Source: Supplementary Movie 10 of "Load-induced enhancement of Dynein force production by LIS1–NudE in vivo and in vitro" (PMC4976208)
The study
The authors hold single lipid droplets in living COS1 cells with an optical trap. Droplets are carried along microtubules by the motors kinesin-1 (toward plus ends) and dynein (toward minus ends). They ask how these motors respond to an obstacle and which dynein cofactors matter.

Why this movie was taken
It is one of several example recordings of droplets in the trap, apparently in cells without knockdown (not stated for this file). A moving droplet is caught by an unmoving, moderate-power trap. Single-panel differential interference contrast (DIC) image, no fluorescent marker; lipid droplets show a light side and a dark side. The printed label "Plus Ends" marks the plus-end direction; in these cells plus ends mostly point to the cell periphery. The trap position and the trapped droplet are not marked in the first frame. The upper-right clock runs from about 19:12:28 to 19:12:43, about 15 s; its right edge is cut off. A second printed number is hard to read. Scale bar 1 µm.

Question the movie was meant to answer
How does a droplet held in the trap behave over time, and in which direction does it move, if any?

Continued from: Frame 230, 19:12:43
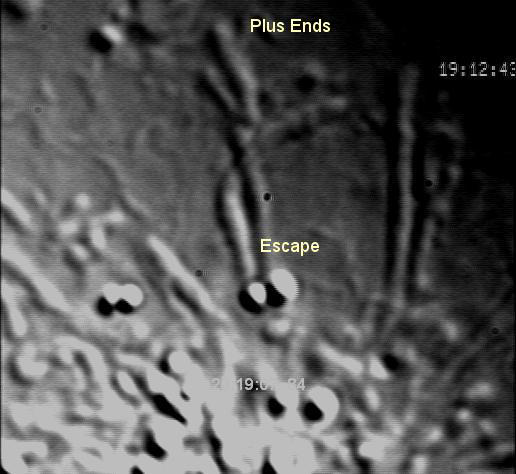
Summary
In this COS1 cell, lipid droplets move along microtubules, with kinesin-1 probably driving plus-endward runs and dynein minus-endward ones. From 19:12:28 to 19:12:29, one droplet travels over 1 µm plus-endward in contact with an organelle strand, probably a mitochondrion. The whole cell is then displaced about 1.8 µm, probably by a stage shift; the droplet lags by roughly 80 nm, a first hint of capture, and by 19:12:30 it is clearly held in the trap.

It stays nearly still for about 12 s, with much less frame-to-frame jitter than the free droplets, but three small events break the hold. At about 19:12:33 it jumps some 60 nm in one frame back to near where it was caught, as if a plus-endward pull had failed. At about 19:12:37 and 19:12:41 it shifts minus-endward more slowly, by 0.15 and 0.1 µm, and keeps these gains. At 19:12:42 it leaves toward the cell interior, and by 19:12:43 it lies about 1.8 µm from where it was held.

Meanwhile, the isolated outer droplet covers nearly 4 µm in intermittent plus-endward bouts, then stops just before the escape. The nearest neighbour ends about 0.8 µm plus-endward of its place at capture. Bulk flow therefore does not explain the escape, though a pull from the attached strand is not excluded.

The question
The droplet arrives moving plus-endward, is held for about 12 s, then escapes in the opposite direction, toward microtubule minus ends. The movie answers clearly on behaviour and direction: the 19:12:28-29 frames show the approach, 19:12:30-41 the hold, and 19:12:42-43 the reversal, which the authors label "Escape". During the escape the neighbour shares only a sideways drift, not the inward run. Supplementary Movie 9 from the same paper shows a similar hold of over 10 s and inward escape. In a LIS1-knockdown recording (Supplementary Movie 13), a trapped droplet makes small excursions but is still held at the end.

It answers only partly on mechanism. Minus-endward gains that do not relax, followed by sustained travel away from the trap, fit dynein taking over, and fit other work in which dynein's forces and persistence grow over attempts under load (PMC6335402). But motors, force and trap status are not visible. One droplet cannot show whether the obstacle caused the reversal or whether it would have reversed anyway, nor which dynein cofactors matter.

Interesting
The inner strand shortens from roughly 3 to 1.5 µm as the droplet advances and is held, then lengthens again, to about 2.5 µm, as it escapes inward. It could be a flexible organelle attached to the droplet, adding load or sharing motors. Contact is clear and attachment likely, but folding or focus could mimic shortening. Label mitochondria and ER, then sever or untether the contact and repeat the trapping.

Free droplets pause and restart at different times. The outer one keeps going plus-endward while the trapped one edges inward at 19:12:41, and stands still while the trapped one escapes. Direction may thus be set on each droplet rather than cell-wide. I am fairly sure of the independence, less of its cause. Track many droplets with labelled microtubules, with and without the trap.

The paired droplets separate, overlap and reappear as two lobes without visible fusion. They may be loosely docked or merely crowded; I am unsure which. Three-dimensional imaging with differently labelled droplets, plus microtubule depolymerisation, would test contact and motor involvement.

